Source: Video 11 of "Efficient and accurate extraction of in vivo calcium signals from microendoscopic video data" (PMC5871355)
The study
The authors develop CNMF-E, a matrix factorization method that models one-photon microendoscope video as neuronal signals, background and noise, and test it on simulated data and recordings from several mouse brain areas.

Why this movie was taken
It is the bed nucleus of the stria terminalis (BNST) example. CaMKII-expressing neurons carry the calcium indicator GCaMP6s (AAV; brighter when calcium rises), imaged through a 0.6 mm GRIN lens with a miniature microscope in a freely moving adult C57BL/6J mouse. Unpredictable footshocks (0.75 mA, 500 ms) were given during a 10 min session; shocks are not described as marked in the video. Top row: raw data; raw minus estimated background (x3); residual after also subtracting denoised neural signals (x3). Bottom row: estimated background; denoised neural signals (x3); demixed signals, with pseudocolours for different extracted neurons. Other panels use a false-colour intensity map. Acquired at 20 frames/s, then downsampled. Printed clock: 650.00 to 1249.20 s. No scale bar visible.

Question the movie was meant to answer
How does the method divide this recording into background, individual neuronal signals and residual over time?

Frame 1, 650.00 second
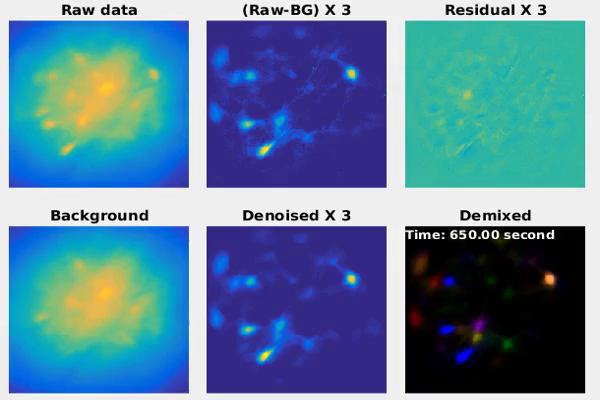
The BNST, part of the extended amygdala, helps set sustained threat and stress responses. Here its CaMKII-expressing neurons report activity through GCaMP6s: spikes open voltage-gated calcium channels, calcium binds the indicator, and fluorescence rises, then decays over about a second or more as calcium is cleared, so one frame reflects recent firing rather than single spikes. Through the GRIN lens, one-photon light also excites neuropil and out-of-focus cells, whose glow overlaps the somata. The method must separate these sources while unpredictable footshocks engage the circuit; nothing here shows whether one has just occurred.

At 650 s activity looks sparse. The tissue glow dominates the raw signal, and almost all of it is assigned to background. Subtracting it leaves a few strongly fluorescent neurons, notably an isolated soma with a thin process, probably a dendrite, and an elongated cell beside a dimmer cluster. Demixing splits that cluster into several adjoining neurons. Other cells are faint, so probably near baseline or only weakly active. The denoised signals retain the main cells, and the residual is nearly flat except for a small soma-sized spot, possibly a neuron the model has not fully captured. Compact bright spots also remain in the background, perhaps steady baseline or out-of-focus fluorescence.

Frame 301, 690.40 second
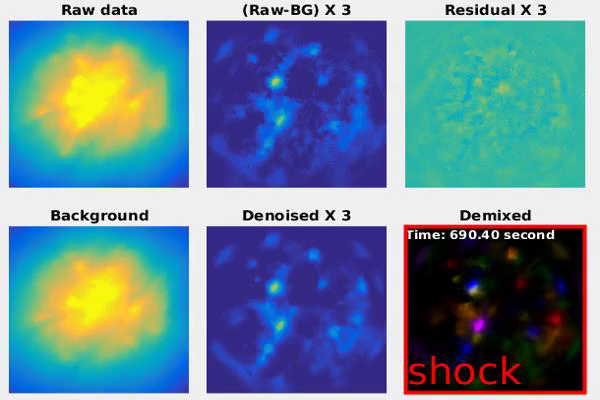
A footshock, which this movie does mark, now coincides with broad recruitment of the BNST. In the preceding 40 s the neurons mostly fired in small groups: two somata linked by a fine process lit up together near 655 s, a wider burst led by one intense soma came at 666 s, the elongated cell and the isolated soma fired again near 671 s, and by 689 s almost every cell was dark.

From that silence, many neurons across the field gain moderate calcium signals within about 1.2 s, with two strong foci that demixing divides among overlapping cells. The isolated soma that was bright at 650 s does not stand out, so this is a different ensemble. The step from silence at the mark makes the shock a likely trigger. Ascending pain and arousal inputs, such as those from the parabrachial nucleus (PMC12597655) and the noradrenergic brainstem (PMC8648454), could carry it; in other work, BNST neurons that make corticotropin-releasing factor are recruited in synchrony by noxious heat (PMC8203647).

The tissue glow also rises sharply, and the model assigns most of that to background, probably summed calcium in neuropil and out-of-focus cells. The residual turns mottled, suggesting some incompletely modelled activity or slight brain movement as the mouse reacts.

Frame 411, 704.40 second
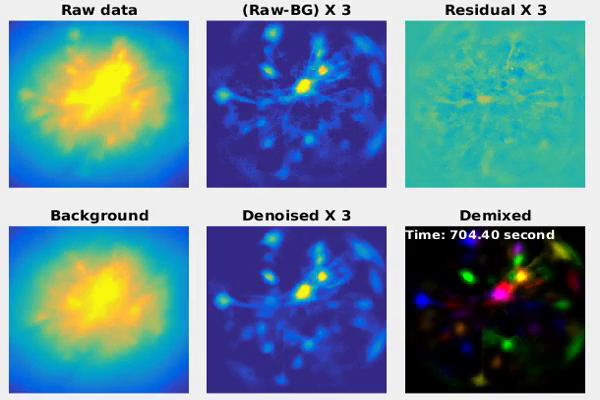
The BNST settles after the shock, then a different set of neurons erupts together. Most shock-evoked calcium signals fade over about six seconds, but one soma peaks later, near 692 s, and dims gradually by 700 s, reflecting slow GCaMP6s decay and perhaps continued firing. An elongated cell then fires almost alone, peaking near 699 s, and is dim again within about three seconds.

By 704 s many neurons have brightened within about 1.2 s, led by two neighbouring somata stronger than the shock-time foci. No shock is marked here or in the seconds before, and the earlier mark stayed up for more than a second, so this burst probably arose without one; a movement or arousal change could have recruited the cells. Its members overlap little with those active at the 690 s shock, which also points to a different drive. Thin processes, probably dendrites, also carry signal.

The diffuse glow had fallen and now rises again, consistent with pooled neuropil and out-of-focus activity. Demixing separates the touching somata, but the residual keeps process-like streaks and a soma-sized patch, favouring incompletely modelled activity, although slight brain movement may contribute.

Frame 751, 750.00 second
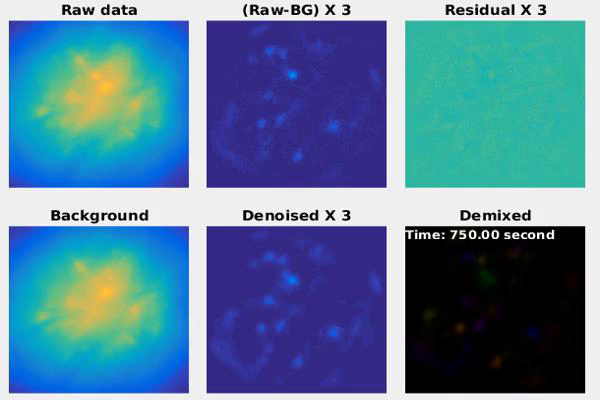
The BNST comes down from its collective burst, and a second marked shock at 720.4 s then recruits one soma strongly rather than the whole field. Before it, neurons take turns: near 710 s a soma beside the former focus leads, and a soma with a long process near the field edge, which had dimmed by 708.6 s, is bright again at 711 s, so it probably spiked anew.

At the shock, a soma that was dark at 719 s becomes intense within 1.2 s together with radiating processes, probably dendrites, while most other cells rise only weakly. The glow rises much less than at 690 s, and the ensemble hardly resembles that one, so shocks do not recruit a fixed set here. The signal has largely faded by 724 s. The 710 s soma fires again near 726 s with neighbours, which is renewed spiking rather than slow indicator decay, another small group lights up near 743 s, and by 750 s nearly all cells are faint. One modest soma stays visible throughout, suggesting repeated firing or a raised baseline.

Most of the glow persists as baseline. The residual holds a long process-like streak at 719 s, probably an unmodelled dendrite or axon, and a soma-sized spot that is strongest at the shock and faint at 719 and 727 s. That spot sits where a soma was extracted near 656 and 666 s, so the model probably under-fits a cell it knows, or a partner overlapping it, rather than missing an isolated neuron.

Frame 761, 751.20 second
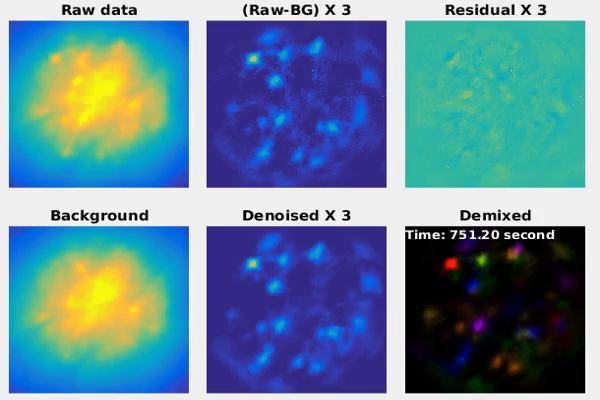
The BNST switches from near-silence to broad synchronous activity within 1.2 s, fast enough for bursts of spikes reported by GCaMP6s. One soma that was almost dark at 750 s becomes the brightest cell, visible even in the raw signal, while many others across the field rise moderately and the soma that led at 750 s no longer stands out. This uneven recruitment argues against a uniform change in light.

A shared input probably drives it. No shock is marked, and the marks at 690 and 720 s stayed up long enough that one would hardly fit unseen between frames. Yet the brightest soma is the one that led within a second of the 690 s shock, and the overall pattern closely matches that response (spatial correlation about 0.8). The burst also comes 30 s after the 720 s mark, which itself came 30 s after the first. A shock that the display failed to mark is therefore possible; movement or arousal remain alternatives.

The diffuse glow climbs with the neurons and goes mostly into background, again suggesting pooled neuropil and out-of-focus calcium. The denoised signals match the main somata, and demixing assigns the brightest to a single source. The residual becomes mottled, with adjacent positive and negative patches near that soma, which hint at slight brain displacement as well as unmodelled activity.

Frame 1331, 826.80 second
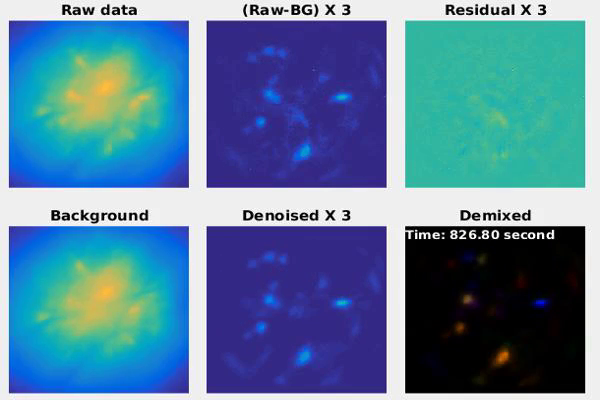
The BNST falls back from its collective burst into sparse, alternating firing, broken by a shock marked at 781.2 s that recruits many neurons moderately. By 756 s most of the ensemble has dimmed and an elongated cell fires strongly, followed by a neighbour with a curved process. The elongated cell then brightens again near 776, 788, 797 and 826 s and falls to near darkness between most of these bouts. Each return requires new calcium entry, so it probably spikes in repeated bouts.

At the shock, cells around the field and the glow rise within about 1.2 s, less strongly than at 690 s, and fade over roughly five seconds. That timing fits shock-driven input, but a burst of similar size near 795 s carries no mark, so other drives reach the same network. One soma prominent in that burst then fires almost continuously from 805 to 823 s, strongest near 818 s, and is weaker by 827 s, when a different cell brightens. One modest soma stays lit almost throughout, suggesting repeated firing or a raised baseline.

The tissue glow peaks with each group event and declines between them, again fitting pooled activity over baseline fluorescence. The denoised signals keep the main somata, but at 827 s a faint web of process-like signal near the centre is mostly lost to the residual as a curved streak, probably unmodelled neuropil or dendrite.

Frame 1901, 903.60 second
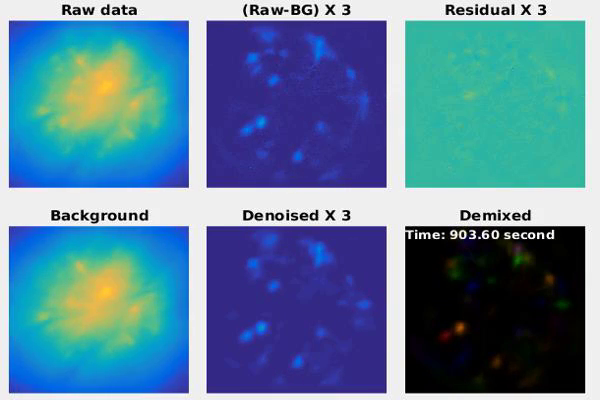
The BNST barely responds to a shock marked at 840.8 s, then produces three collective bursts without a mark. At 840.8 s only a few already active cells are lit and the glow does not rise, so the marked shock either failed to move these neurons or was not delivered as marked. Small groups then take turns. Around 852 s two adjacent somata brighten, and a soma lights up with its long straight process, probably a dendrite; demixing gives both a similar tint, consistent with one extracted cell. By 865 s nearly all cells are dark except one elongated edge neuron. The modest soma noted earlier as nearly always lit also dims almost completely, which favours repeated firing over a fixed raised baseline.

At 870.8 s and again at 900.4 s the whole field jumps within about 1.2 s. Both bursts recruit cells much like those of the 690 and 781 s shocks, and both fall on the 30 s spacing of the marks seen so far, so unmarked shocks are a serious possibility. The burst at 878 s is different: one soma fires with radiating processes, then a neighbour and many other cells join, as they did without a mark at 704 s. By 888 s another soma dominates, fading by 895 s, and at 904 s moderate activity remains from the last burst.

The glow surges at each burst, mostly as background, and hardly changes at the marked shock. The residual turns mottled at the bursts and then flattens, suggesting imperfect fitting or slight movement.

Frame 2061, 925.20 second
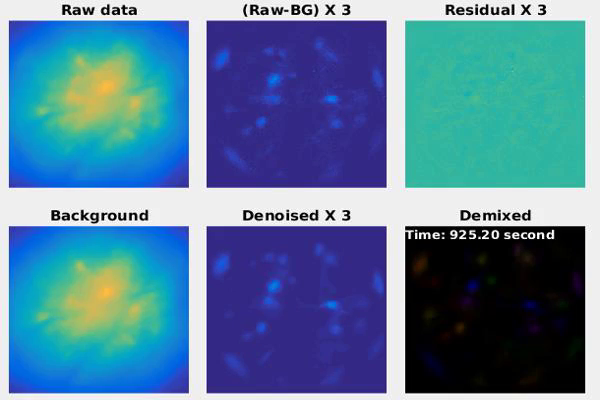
The BNST returns to sparse, alternating firing, interrupted by a smaller burst. The group active at 904 s mostly dims within about three seconds, but two adjacent somata outlast it. One of them goes nearly dark by 918 s while its partner stays lit, so demixing is right to treat them as separate neurons. Their long signals outlast a single brief transient and suggest repeated firing.

Near 921 s a compact cluster brightens together with a few distant cells, then largely fades by 925 s as other neurons carry weak to moderate signals. This partial recruitment probably reflects input shared by a subset; no shock is marked anywhere between 904 and 925 s. Some cells near the field edge look stretched, possibly from lens aberration.

The glow rises modestly with the burst and then falls, mostly within background. A faint soma-sized residual spot comes and goes from about 907 to 918 s. It sits on a soma the model extracted strongly near 890 s, so it probably marks weak activity the fit leaves out, or an overlapping partner, rather than a wholly missed neuron. The burst's mottling clears by 925 s.

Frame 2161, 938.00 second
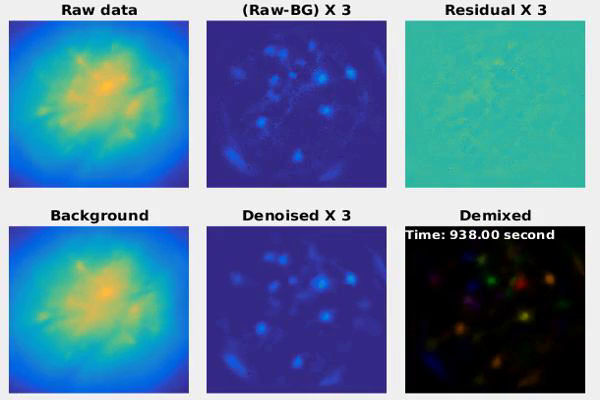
The BNST erupts into the strongest collective burst seen so far, and it does so before the marked shock. Activity is weak at 925 s; by 926 s a broad ensemble is active, and at 927 s another soma and its radiating processes, probably dendrites, become intensely bright. By 929 s that soma is weaker and another, with a long process, stands out, so recruitment shifts between cells.

Activity has roughly halved from its peak when the shock is first marked at 930.4 s, and it keeps falling through the mark. The glow falls too, so this shock cannot have triggered the burst and draws no broad response of its own. Arousal, movement or an unseen earlier event could have started it. Within about three seconds of the mark a soma with a curved process and a few neighbours brighten while the wider field dims, which could be a small shock response or ordinary turn-taking. Near 935 s a soma touching one of those neighbours leads, and demixing separates the two; by 938 s modest, scattered activity remains.

The glow's surge goes mostly into background. Demixing keeps processes with their somata, while streaky residual at the peak suggests missed processes or slight movement.

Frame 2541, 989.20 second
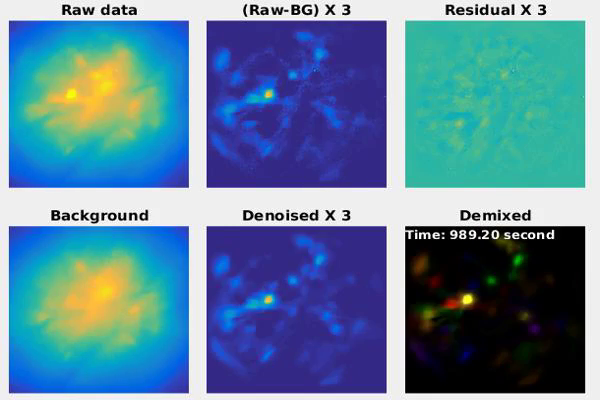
The BNST moves from focal firing into a field-wide burst that builds before, and is boosted at, a shock marked at 960.4 s. From 944 s one soma fires intensely with a touching neighbour while most other cells stay weak; an elongated cell joins at 948 s, and both then dim. The first soma's changed demixed tint near 955 s hints that two extracted sources overlap there.

The elongated cell flares again at 957 s and many neurons follow by 958 s, before the mark. At 960.4 s the glow steps up again and other somata that were silent a second earlier brighten, a pattern close to the 690 s response, so the shock probably recruited more cells on top of a burst already running. Leadership passes to another elongated cell and its neighbours at 962 to 965 s, and the field is quiet by 972 s. The 944 s soma and the isolated soma with its process then fire, and a brief ensemble flickers at 978 s with the first elongated cell bright again. At 989 s the 944 s soma is intense, now with a different set of neighbours mainly on one side, suggesting input to a subset; no shock is marked then.

The glow swells with the wide burst and less at 989 s, mostly as background. Mottled residual returns both times; paired positive and negative patches at 989 s suggest slight movement or imperfect fitting.

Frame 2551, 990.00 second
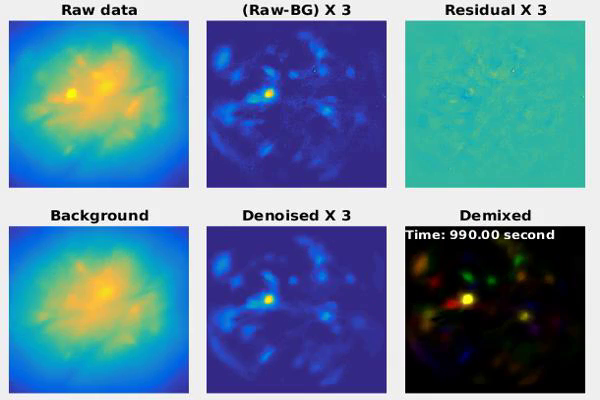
The BNST's localized burst carries on but recruits new members within 0.8 s. The leading soma brightens slightly, so its spiking probably continued. A soma just beside it, with a curved process that is probably a dendrite, comes up clearly, as do one across the field and two smaller, more distant cells. Others active at 989 s dim, including a neuron close to the newly bright one across the field. Demixing gives these two close cells different tints, and their opposite changes support treating them as separate neurons. The ensemble is now less one-sided than I described at 989 s, which fits staggered input or local spread of excitation, though neither can be tested here.

The tissue glow barely changes and stays in background. The residual's mottling largely clears, leaving a small paired patch near the leader. That is fast for GCaMP6s decay, so it favours brief brain movement over missed neurons as its main source. No shock is marked.

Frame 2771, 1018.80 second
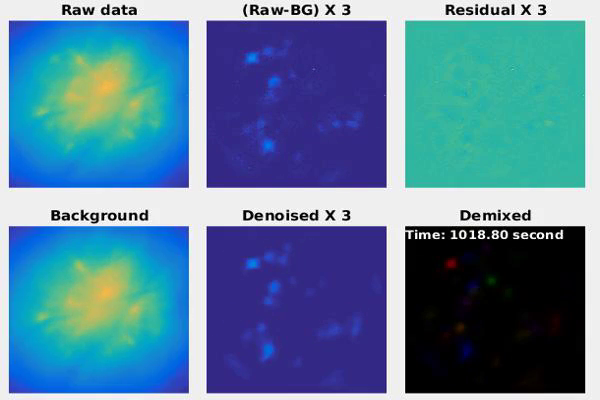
The BNST leaves its localized burst and returns to sparse firing, then recruits a moderate ensemble before nearly falling silent. By 994 s only the former leader and one distant soma stand out, as most cells clear their calcium. The leader dims further by 1000 s while another soma brightens, then recovers by 1004 s, so it probably spiked again rather than simply decaying.

At 1009 s several separated neurons are active together, including a soma with a curved process beside the leader. The field is almost dark by 1015 s, and by 1019 s a different handful carries weak signals while the leader is nearly silent. Input reaching changing subsets could explain this; no shock is marked.

The glow falls, rises modestly at 1009 s and falls again, mostly as background. The leader's demixed tint changes at 1009 s, again suggesting overlapping sources, but a negative residual patch there means the model assigns it too much signal, so that separation is less certain.

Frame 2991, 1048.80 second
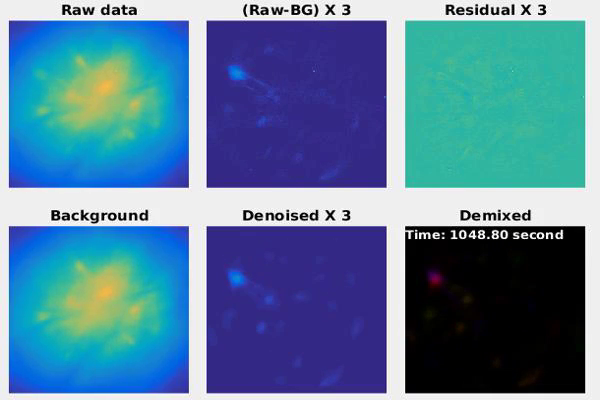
The BNST responds broadly to a shock marked at 1021.2 s, then hands activity between subsets and falls nearly silent. Scattered cells were already rising at 1020 s; at the mark many more join and the glow peaks. The ensemble includes the soma that led after the 690 s shock and again at 751 s, so some neurons recur across these events. The response fades within about four seconds, leaving a compact cluster with fine processes and several somata at 1024 s.

By 1028 s an elongated neuron fires strongly, and by 1031 s a second burst, without a mark, is led by another elongated neuron and a neighbour across the field. Both elongated cells are dimmer but still lit at 1034 s, so their spiking probably continued after the peak. At 1036 s a soma with a long straight process fires almost alone. Near 1039 to 1041 s neighbouring somata and a web of processes carry calcium together, suggesting input shared by that region. Nearly all are dark by 1044 s, and at 1049 s one soma stands out, with thin processes that are probably dendrites.

The glow rises at the shock, near 1030 s and at 1040 s, then falls, mostly as background. Residual mottling clears with each burst, but faint streaks along the last neuron's processes remain: the denoised signal smooths these fine branches, so they are captured less well than the soma.

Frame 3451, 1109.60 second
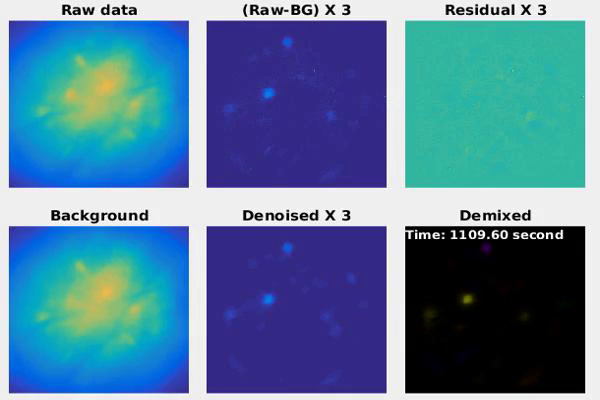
The BNST alternates between group activity and near-solitary firing, with its largest burst of this stretch near 1055 s and no shock marked. From near-silence at 1053 s, many neurons brighten within about two seconds, led by an intense soma with a broad band of processes and by a row of others; by 1058 s only moderate, scattered calcium remains. A shared input could drive it. An elongated cell then fires alone near 1060 s, and by 1069 s nearly all are quiet except one soma bright enough to show in the raw signal.

A different soma flares at 1074 s with a few others and is still the leader at 1079 s; two others stand out at 1089 s. At 1100 s a smaller burst recruits a row of somata and another intense cell, following a band of processes at 1099 s. The 1074 s soma is dark by 1108 s but lit again at 1110 s, so it probably spiked anew.

The glow is highest at 1055 s, when most cells are active, and stays low around the solitary cells, which supports the view that it pools population activity. Demixing gives the 1074 s soma the same tint at 1079 and 1110 s, but a dim, different tint near 1089 s hints at an overlapping source. Residual mottling comes and goes with the bursts, leaving only a faint spot at 1110 s.

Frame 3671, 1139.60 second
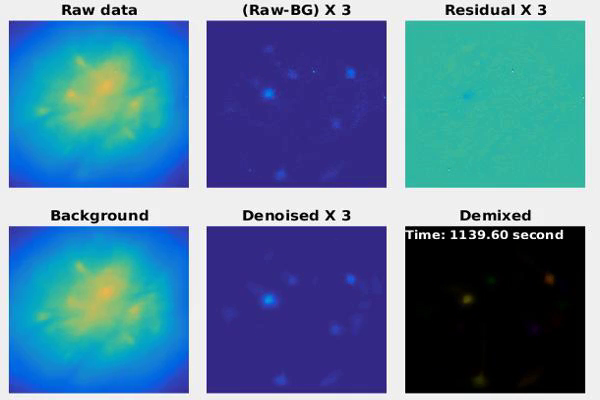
The BNST responds to a shock marked at 1110.8 s with one of the sharpest field-wide rises seen so far, then narrows to one strongly firing neuron before quieting. At the mark many cells gain calcium within about 1.2 s from near-silence, including the soma that was lit at 1110 s and its neighbour, which fits shock-driven input. About two seconds after onset an elongated neuron joins and becomes the leader. It is still bright at 1119 s and lit at 1124 s, outlasting a single brief transient, so it probably keeps spiking. Another ensemble, including edge neurons, fires at 1122 s without a mark.

The soma that led at the shock is weak by 1115 s, bright at 1119 s, weaker by 1124 s and strongest at 1130 s, with nearby processes active while most of the field is quiet. These rebounds need new calcium entry, so it probably fires in repeated bouts. It fades by 1140 s, while a distant soma that brightened near 1136 s is also dimming.

The glow peaks with the population at the shock, not with this soma at 1130 s, and the background largely excludes the soma's flash. Positive residual at the elongated cell near 1115 s and negative residual at the soma near 1138 to 1140 s suggest the model underestimates the first signal and overestimates the second.

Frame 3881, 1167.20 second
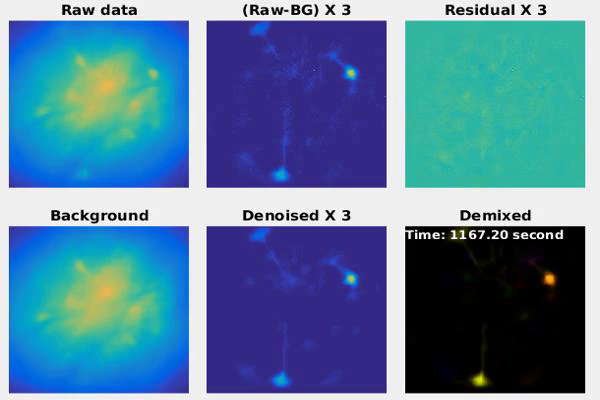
The BNST is broadly recruited at a shock marked at 1140.4 s, falls nearly silent, then restarts with a few separate neurons. From quiet at 1139.6 s, cells across much of the field and the glow rise by the time the mark appears, which fits shock-driven input. An elongated neuron lags, becoming intense only at 1141.6 s, and leads to 1144 s; by 1149 s a different elongated neuron dominates, with processes extending from both ends, probably dendrites. The delayed leaders could be slower members of the response or separate firing. Nearly all cells are dark by 1158 s.

The isolated soma with its process fires near 1161 s, and a soma with a curved process leads by 1163 s. That cell has faded by 1167 s, while the isolated soma, which had dimmed in between, is bright again, so it probably spiked anew. Another soma lights up with a long, straight process, and demixing gives both the same tint, consistent with one neuron.

The glow surges at the shock but stays low during these later solitary signals, again fitting pooled activity. Negative residual at the 1130 s soma recurs near 1157 s, when the denoised signal shows a cell barely present in the data, so the model overestimates it there.

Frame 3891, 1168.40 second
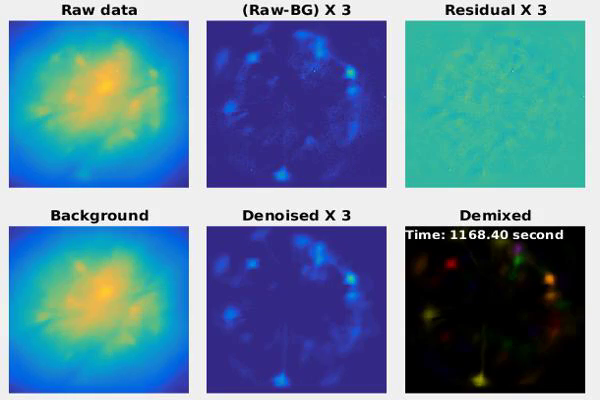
The BNST shifts from a few separate active neurons to a moderate, scattered ensemble within 1.2 s. Two somata on the far side of the field from the leading cell, a chain of cells beside the leader and a soma touching it all gain calcium, while the leader dims and another previously active cell with a process fades. These opposite changes again argue against a uniform rise in light. Shared input probably recruits the newcomers; no shock is marked, and marks elsewhere stay up about as long as this gap or longer, so one was probably not missed.

The soma with the long, straight process stays lit, but its process nearly vanishes from the background-subtracted data. Thin dendrites often clear calcium faster than somata, although the rising background could also have absorbed it. The denoised signal keeps a faint process, as expected when one fixed cell shape is scaled by one trace.

The central glow rises mostly within background, so the dark centre after subtraction need not mean central neurons are silent. The residual becomes only slightly mottled.

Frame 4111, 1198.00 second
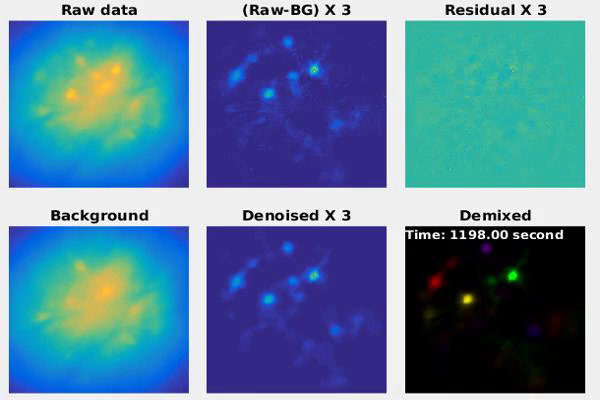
The BNST falls from its scattered ensemble into near-silence, then recruits a different group. By 1174 s most cells have cleared their calcium, but the soma with the long process, which had been fading, brightens again near 1175 s and is dark by 1181 s, so it probably spiked anew rather than simply decaying.

Another soma is then active almost alone near 1181 s. It dims by 1188 s as a few others brighten briefly, stays faint to 1196 s, and flares to an intense signal by 1197 s; at 1198 s it is joined by a new leader with thin processes, probably dendrites. The peripheral chain from 1168 s is largely silent, so input now seems to reach another subset; no shock is marked.

The glow stays at its lowest from about 1181 to 1195 s and rises with the group, again fitting pooled activity. The two strongest somata show in the raw signal but are largely excluded from background, and demixing separates them. Residual mottling returns only weakly. A pinpoint in the leader was present when that cell was silent, so it is probably a sensor defect rather than missed activity.

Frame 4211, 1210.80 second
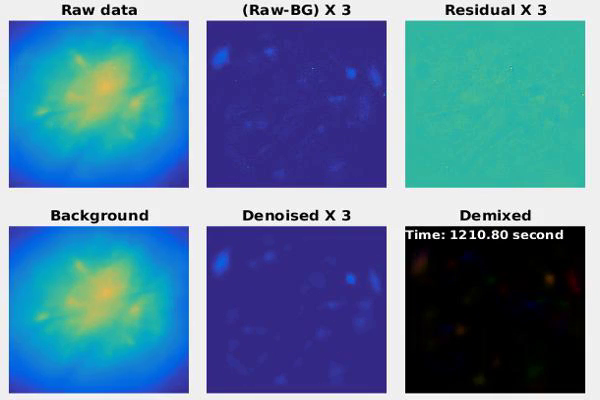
The BNST mounts the broadest activation seen in this movie, peaking in the frame where a shock is marked at 1200.4 s. Recruitment is already under way at 1199.2 s, when a patch of neurons and processes on one side of the field is active without a mark. A far larger second step then follows: dozens of neurons carry strong calcium, and the two 1198 s leaders are no longer the brightest, so a different ensemble takes over. The shock probably drives this second step through pain and arousal input, on top of activity that began before it, although a mark drawn slightly late cannot be excluded.

Most cells dim by 1202 s, but an elongated neuron and its neighbours stay bright to 1204 s, suggesting longer firing. Near-silence follows at 1207 s. A few edge neurons then brighten at 1208 to 1209 s, probably through new spiking, and are fading by 1211 s.

The glow surges beyond the display range, mostly as background, and falls with the ensemble. Demixing separates many overlapping somata, but radial streaks and soma-sized patches in the residual at the shock suggest movement plus unmodelled activity; they are nearly gone by 1204 s. The pinpoint noted at 1198 s persists with its cell silent, supporting a sensor defect.

